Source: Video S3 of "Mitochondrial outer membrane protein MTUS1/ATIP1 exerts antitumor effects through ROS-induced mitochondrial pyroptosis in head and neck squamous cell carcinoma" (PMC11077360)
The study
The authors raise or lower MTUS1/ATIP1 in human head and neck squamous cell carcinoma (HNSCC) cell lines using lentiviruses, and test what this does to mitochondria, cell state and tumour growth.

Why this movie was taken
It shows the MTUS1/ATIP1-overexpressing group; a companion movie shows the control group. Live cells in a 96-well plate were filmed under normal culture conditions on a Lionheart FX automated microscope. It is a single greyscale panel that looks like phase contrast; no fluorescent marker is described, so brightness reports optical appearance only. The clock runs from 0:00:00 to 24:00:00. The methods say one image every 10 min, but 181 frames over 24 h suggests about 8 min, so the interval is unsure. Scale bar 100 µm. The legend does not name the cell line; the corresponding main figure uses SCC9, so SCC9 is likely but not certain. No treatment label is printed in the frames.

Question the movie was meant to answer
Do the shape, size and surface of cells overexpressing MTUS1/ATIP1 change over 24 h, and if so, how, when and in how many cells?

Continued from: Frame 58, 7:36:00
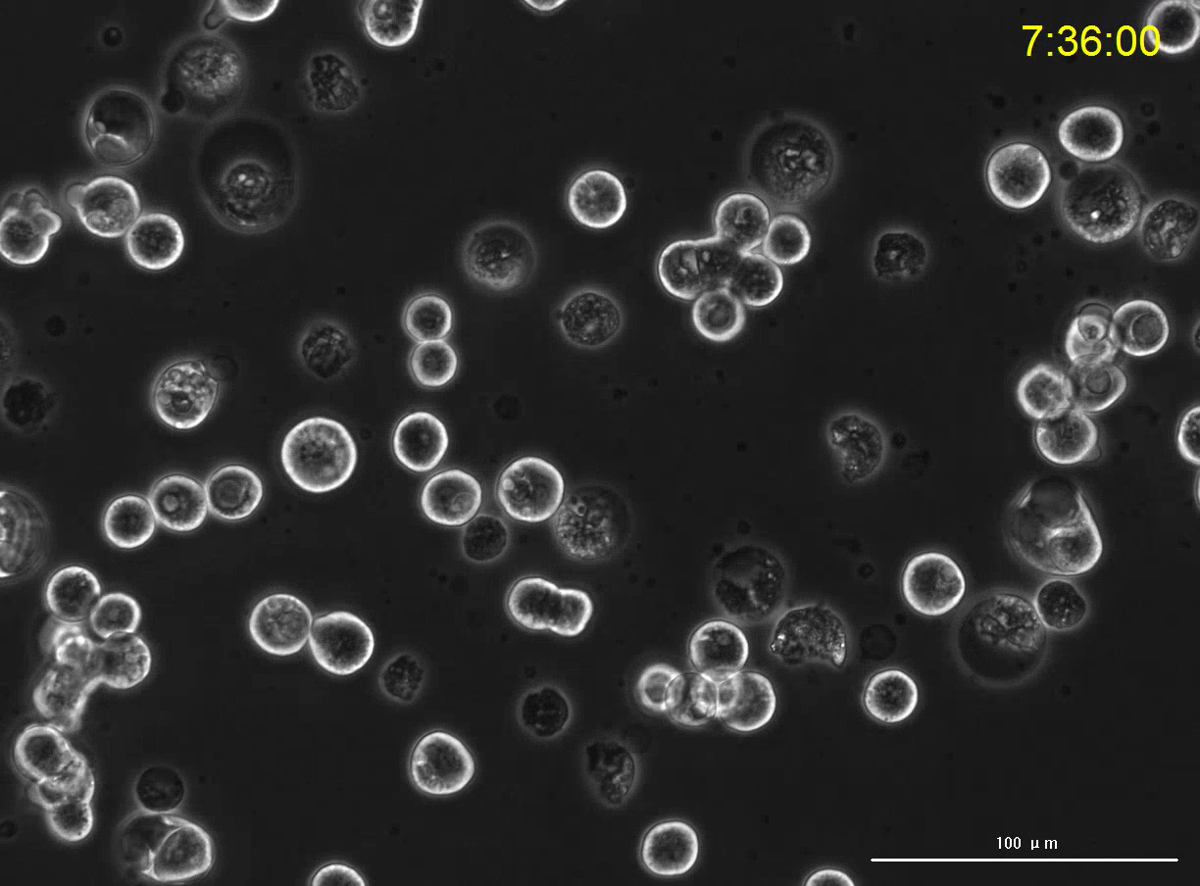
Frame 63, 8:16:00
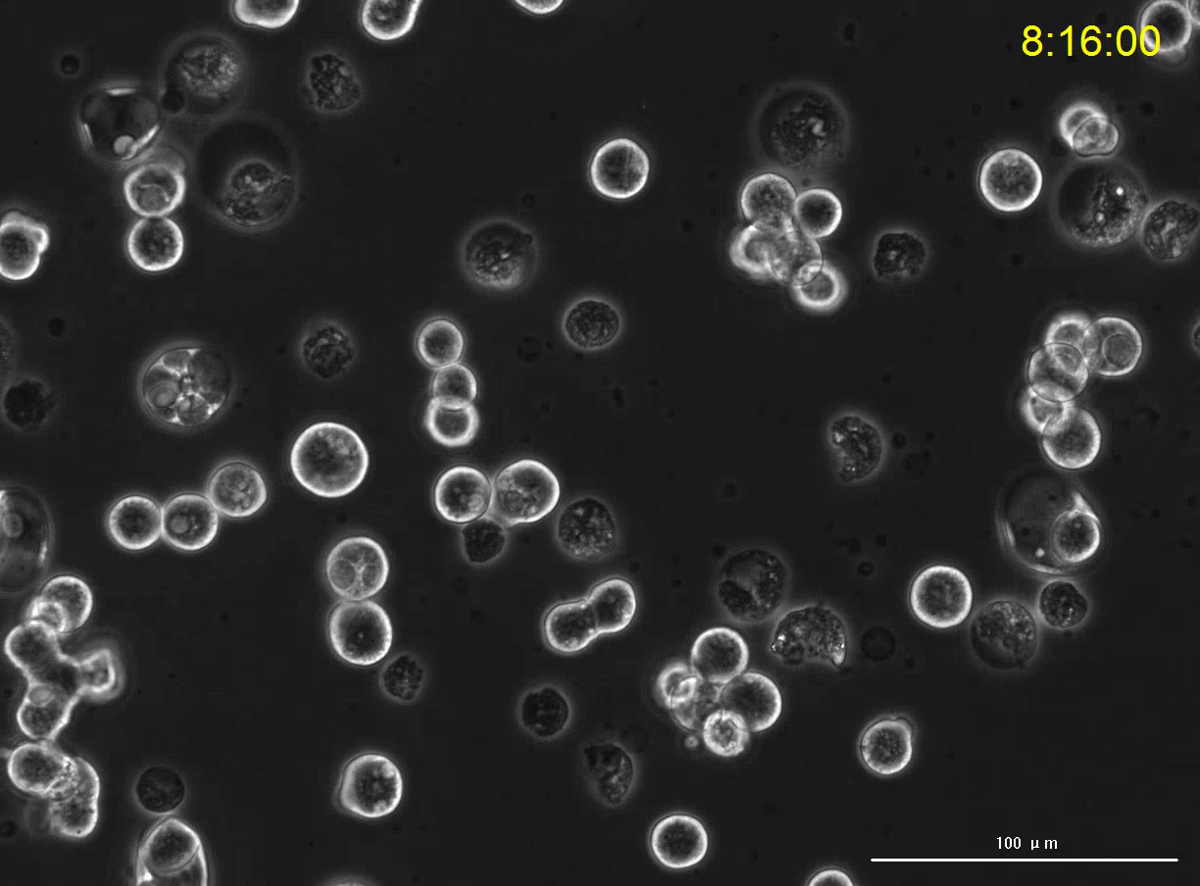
Vacuoles now dominate in several cells whose plasma membrane still looks sealed. The compact granular cell at left, probably the giant one that had shrunk, swells again from about 22 to 29 µm as its granularity gives way to large clear compartments between thin cytoplasmic septa. Its apparent recovery has therefore not held. The upper cell of the pair below it changes likewise: mottling at 7:36 becomes a few large, partitioned vacuoles by 8:16, probably by fluid entry and vacuole fusion. Endosomes, macropinosomes or swollen ER could be the source; phase optics cannot tell.

Lysis also proceeds. The balloon at lower right is about 30 µm to 7:52, then shrinks over three frames to about 21 µm by 8:16, leaving a granular remnant, as expected if fluid escapes through a torn or leaky membrane. The central group's ballooned cell ends similarly.

A lower-left cell's bleb, clear at 8:08, is already shrinking by 8:16. One upper-right oval cell becomes two overlapping bodies: division, lobing or a tumbling pair. The long-blebbing cell remains smooth, and most cells remain refractile and unspread.

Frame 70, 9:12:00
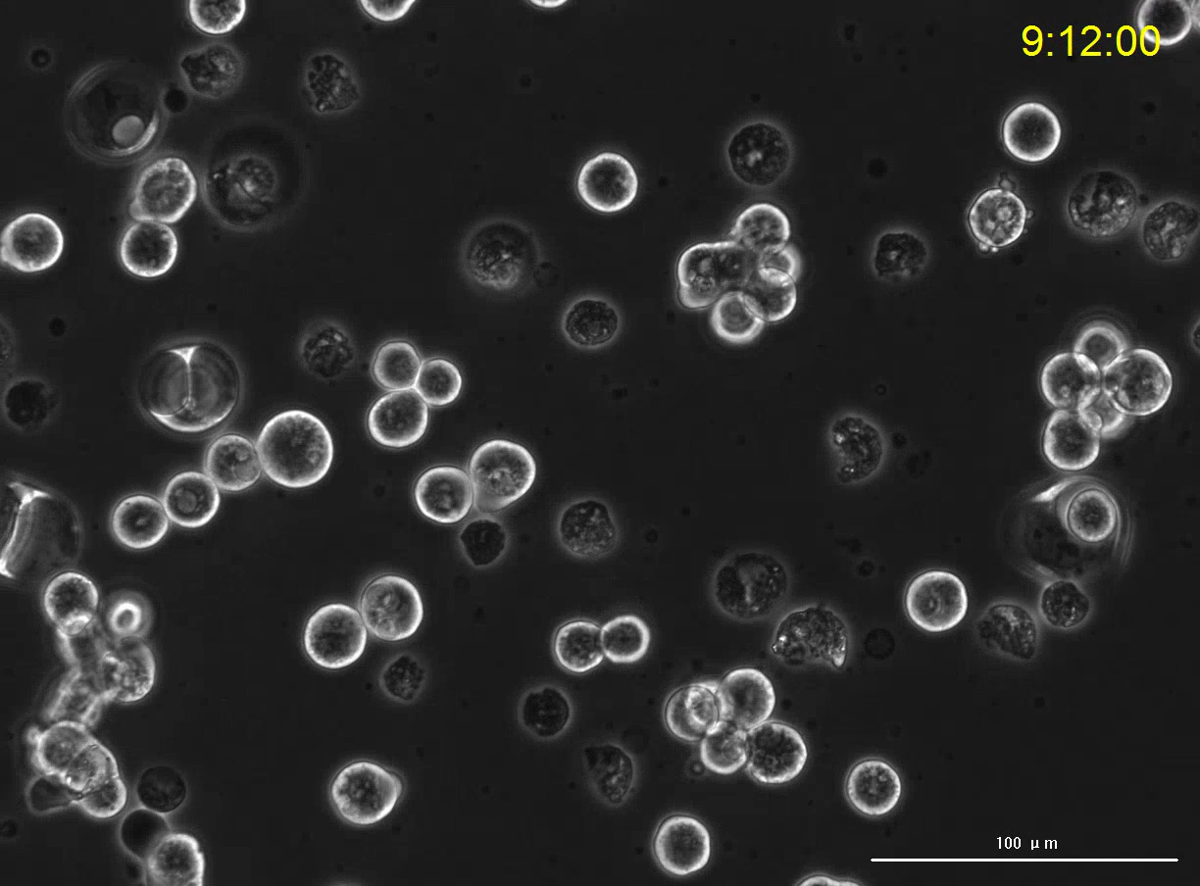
Fluid handling now diverges between cells that are probably still sealed and those that have failed. In the giant left-hand cell, the many vacuoles merge into two large compartments by 8:48, leaving one thin cytoplasmic septum as the cell grows from about 29 to 33 µm. Vacuole fusion plus continued water entry would explain this. In the vacuolated cell of the pair below, the partitions become less distinct, so vacuolation can apparently regress. At right, a round refractile cell lies inside a larger vacuolated one, a probable cell-in-cell structure.

Elsewhere, four ballooned cells shrink to granular remnants, including those above the upper cluster (about 30 to 20 µm) and at upper right (31 to 23 µm). Their membranes have probably torn, letting the trapped fluid escape.

The upper-right two-lobed body is a dumbbell from 8:24 to 8:32 and one smooth, round cell by 8:40, as if a division furrow regressed or two daughters closed up again. Its previously smooth round neighbour bulges at 8:48, roughens by 8:56 and is blebbed with vesicles by 9:04. The lower-left cell's bleb swells again at 8:24, then subsides, showing an active cortex. The long-blebbing cell stays smooth; most cells remain refractile and unspread.

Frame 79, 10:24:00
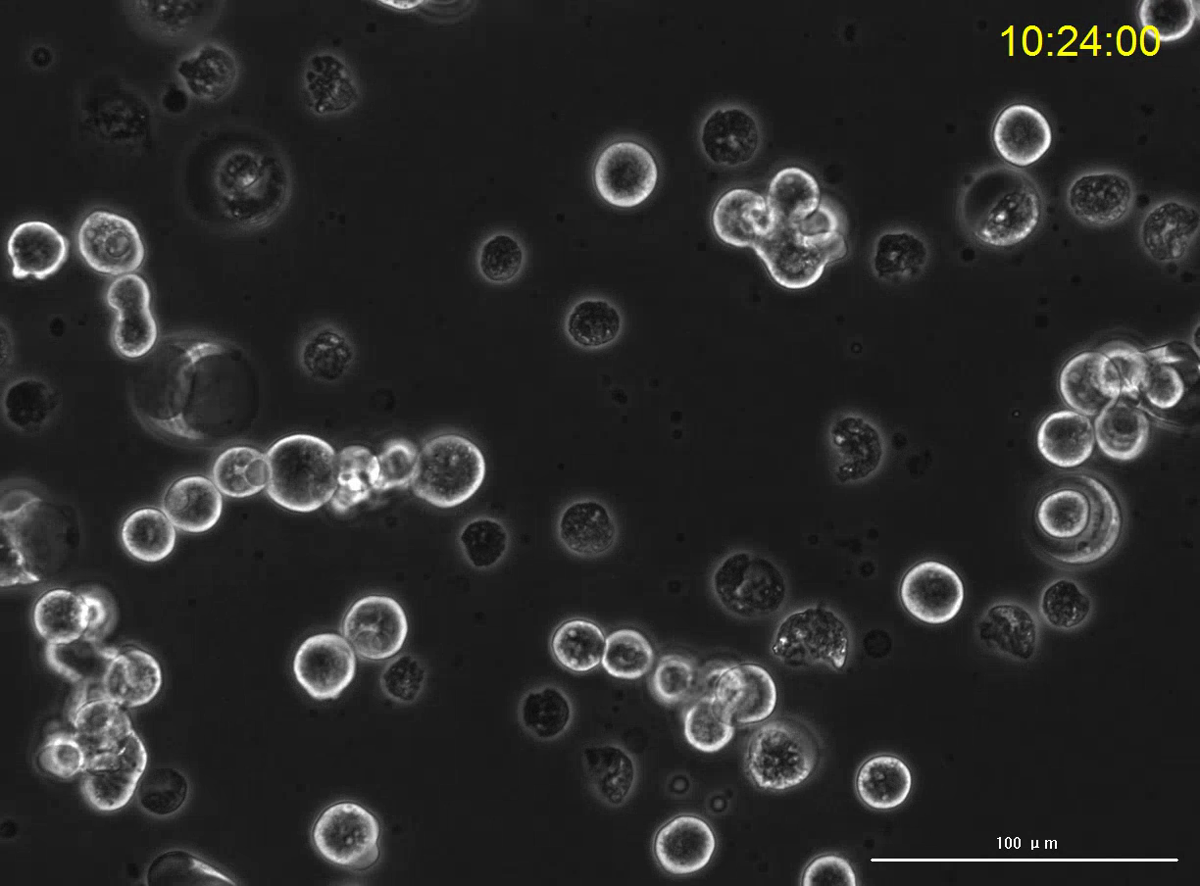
Surface recovery proves temporary in one cell. The upper-right cell that was blebbed and shedding vesicles is nearly smooth by 10:00, so its cortex had probably reattached, yet between 10:08 and 10:24 it balloons from about 19 to 27 µm with its granules pushed aside. Volume control can thus fail even after blebbing stops. A cell at the edge of the lower cluster turns rough by 9:36 and begins to swell by 10:24.

The upper-left vacuolated cell fades to a granular remnant between 9:36 and 10:00, probably through rupture. The giant left-hand cell reaches about 42 µm and pales; given its tumbling, rupture remains unproven.

At right, a body stays enclosed in a larger one from 9:36 to 10:24, through changes in orientation, which favours a cell-in-cell structure over chance overlap. In the left-hand pair, the lower cell furrows by 10:08, looks like two touching round bodies at 10:16 and is a dumbbell at 10:24; cytokinesis is likely under way, but no lasting separation is seen. Floating groups join into a chain, still without spreading.

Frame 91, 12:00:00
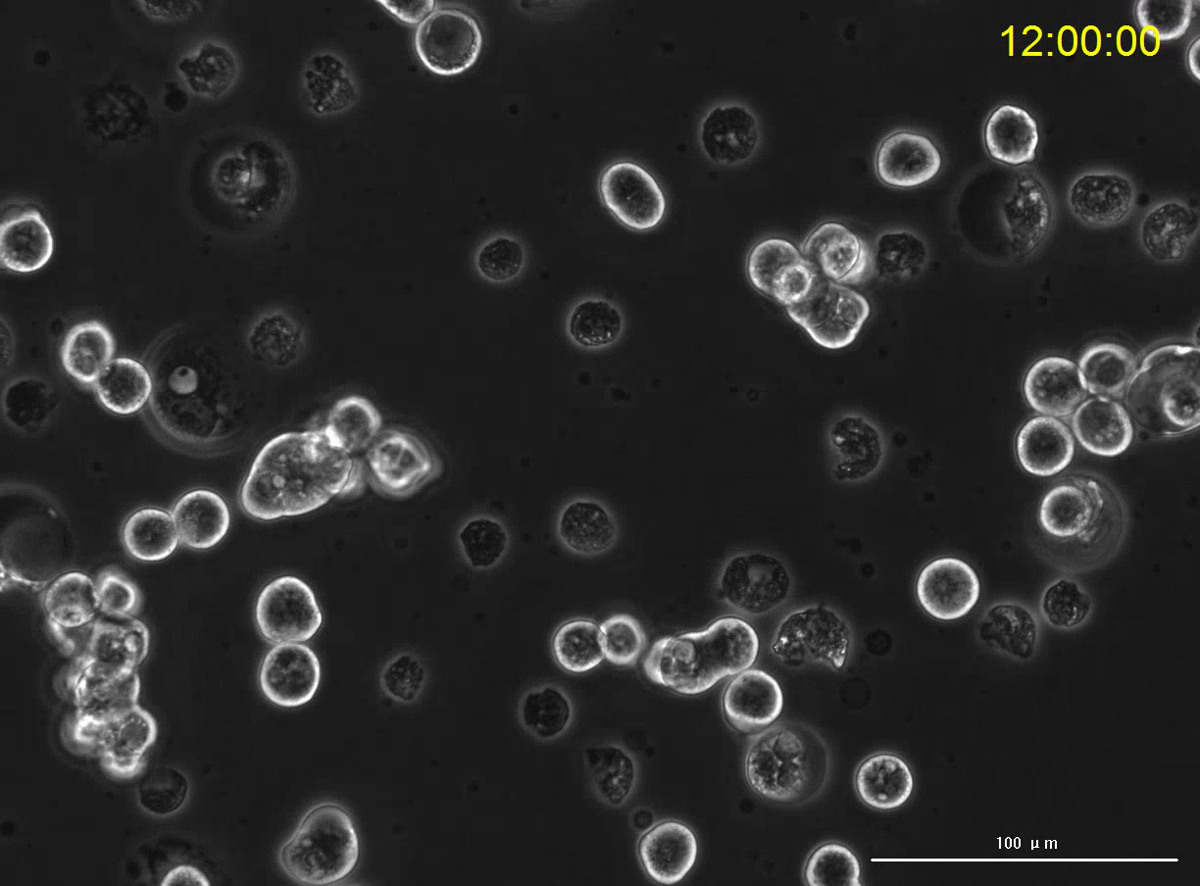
Membrane failure now separates the two partners of the right-hand cell-in-cell structure. The crescent-shaped host loses contrast mainly between 11:28 and 11:44, becoming a swollen granular ghost, while the inner cell stays refractile. The host has probably ruptured, whereas the inner cell appears intact inside its own membrane, which strongly supports true enclosure. The giant left-hand cell pales between 10:56 and 11:12, then stops tumbling, its granular contents and one round body barely changing; rupture is likely. The upper-right balloon swells further, from about 27 to 33 µm.

Intact cells instead tighten their contacts. In the left chain, a large cell and its neighbour lose their visible boundary and form one smooth teardrop, suggesting cadherin-based compaction, although fusion or engulfment remains possible.

Divisions start but do not hold. The left-hand dumbbell becomes one rounded body by 10:40. A smooth upper-centre cell of about 20 µm is replaced at 11:04 by two touching cells of about 15 µm, which still touch at 11:52 and form one oval by 12:00. The two together have nearly the volume of the first, so it probably divided and then its furrow regressed or its daughters pressed into one outline; overlap after drift is less likely.

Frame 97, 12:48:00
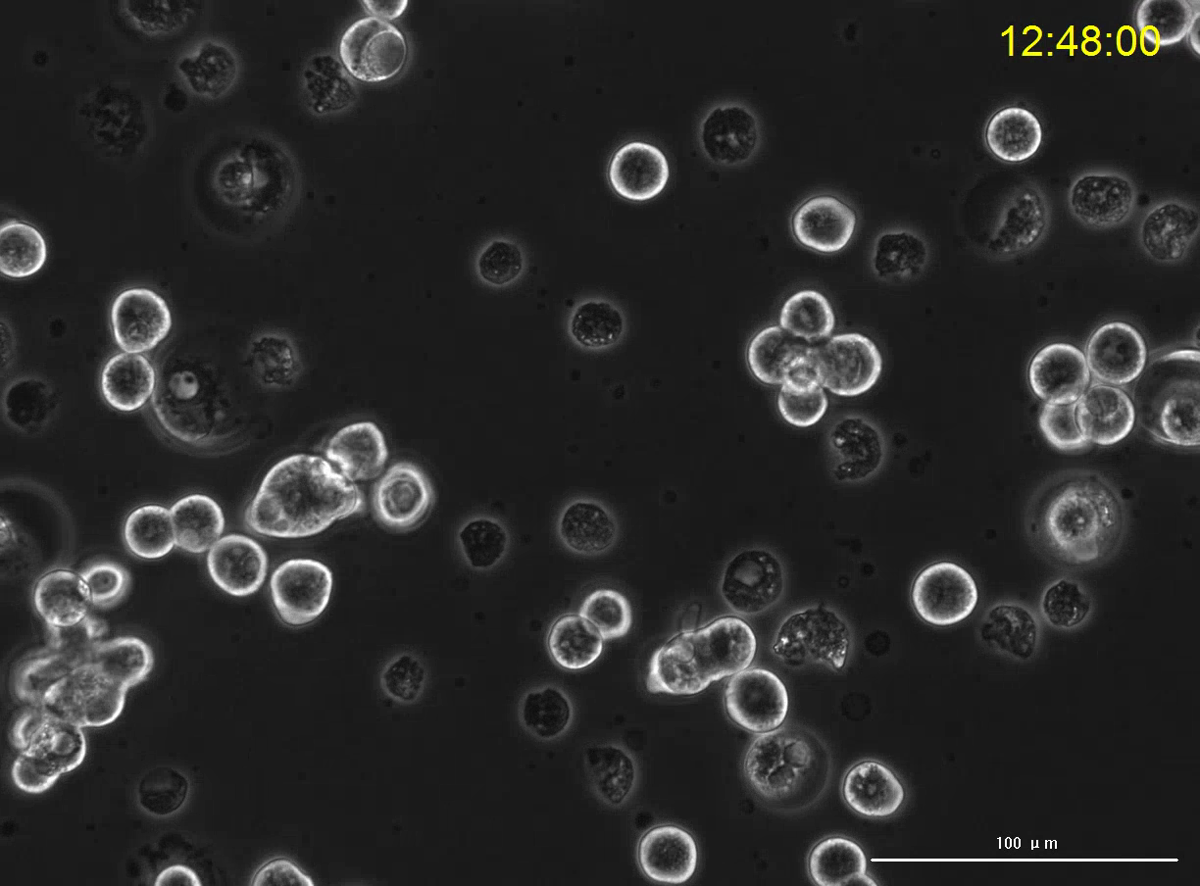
The inner partner of the right-hand cell-in-cell structure is now harder to read than its host. Sharply refractile at 12:08, it loses that rim from 12:16 and by 12:48 looks paler and granular inside the host ghost. Damage shared with the host could explain this, but so could a tilt or shift that leaves host remnants over it, so its rupture is not established. A large round compartment becomes evident from 12:16 in the topmost cell, pressing its cytoplasm into a crescent: a giant vacuole or another enclosed cell.

Cortical failure begins in a fresh cell. The smooth upper-right cell beside the balloon is uneven at 12:00, rough at 12:08 and smooth again by 12:32, but smaller (about 19 to 16 µm), so it has probably lost some membrane and cytoplasm before resealing.

Other cells keep a working cortex. In the pair that joins the left chain, the outer cell pushes out a smooth bulge at 12:16, loses it by 12:24, then deforms again from 12:32 while staying refractile. The compacted teardrop persists. The upper-centre oval rounds up by 12:08 and stays single. Many cells remain refractile, and none clearly spreads.

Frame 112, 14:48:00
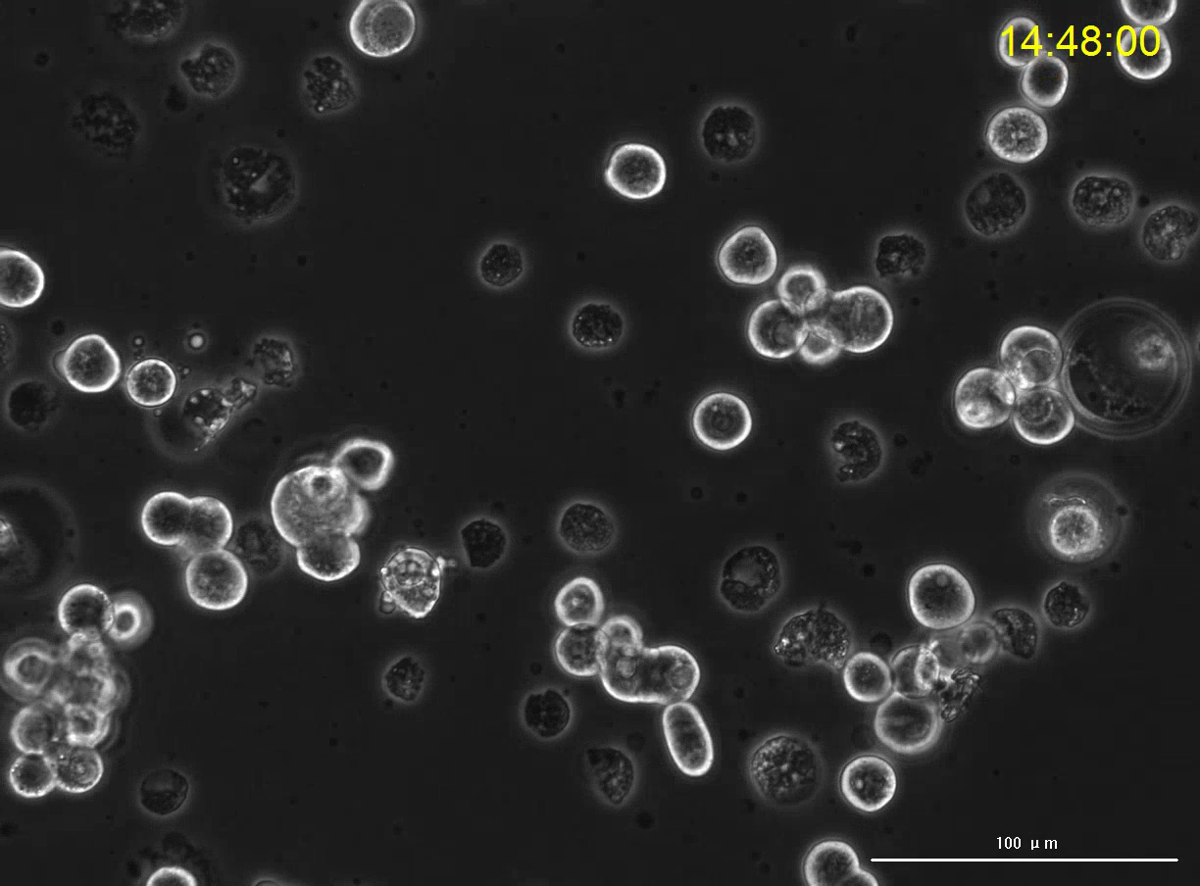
Membrane failure keeps reaching individual cells, and a blebbing cell again restores its surface. In the upper-left pair, the lower cell blebs at 14:08, is rough with vesicles at 14:16 to 14:24 and is smooth by 14:32, slightly smaller and with vesicles around it. Its cortex has probably resealed against the membrane, and shedding may have removed damaged patches. A similarly blebbed cell appears beside the left chain by 14:48, probably detached from it.

Ballooned cells collapse to granular remnants: at upper right by 13:52 (about 33 to 21 µm), at upper left gradually after 13:52, and at lower centre mostly after 14:24. The giant left-hand cell holds its roughly 40 µm envelope until 13:04 but is a collapsed remnant by 13:28, so final tearing can come long after it pales.

The right-hand enclosed cell shows a bright rim again from about 13:12 and is about 20 µm across, which favours an intact membrane within the host ghost. The left teardrop becomes rounder, consistent with compaction or fusion. Many cells remain refractile; none clearly spreads.

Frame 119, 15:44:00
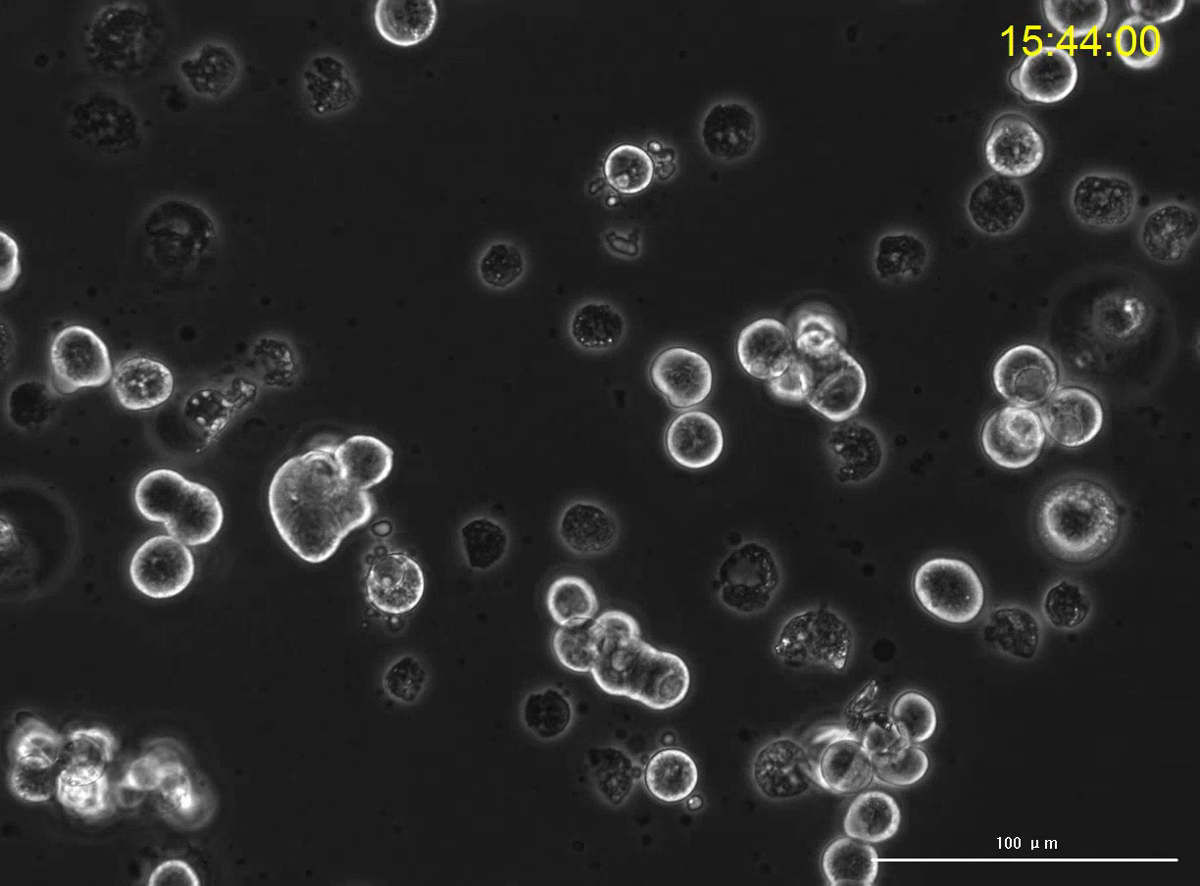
Surface repair again proves insufficient to save cells. The lower cell of the upper-left pair, smooth after shedding vesicles, turns granular from about 15:12 and swells from about 16 to 20 µm, so it has probably lost volume control despite cortical repair. The upper-right cell that had roughened, shrunk and smoothed is likewise granular by 15:12 and carries a thin clear cap by 15:44. Three other cells are at the earlier stage: the blebbed cell beside the left chain smooths by 15:44, while an upper-centre cell and one at lower centre are smaller (the first about 20 to 16 µm), refractile and ringed by vesicles by 15:28. Vesicle shedding probably removes membrane and some cytoplasm while the remaining membrane reseals; apoptotic fragmentation would look similar.

At right, the enclosed cell's rim blurs at 15:04 but is bright again at 15:12. The granular material that widens its outline probably belongs to the dead host, so its own membrane may well be intact. The giant balloon nearby pales after 15:04, consistent with rupture, although defocus contributes.

The left teardrop's lower cell merges into its smooth outline, extending compaction or fusion. Many cells remain refractile and unspread.

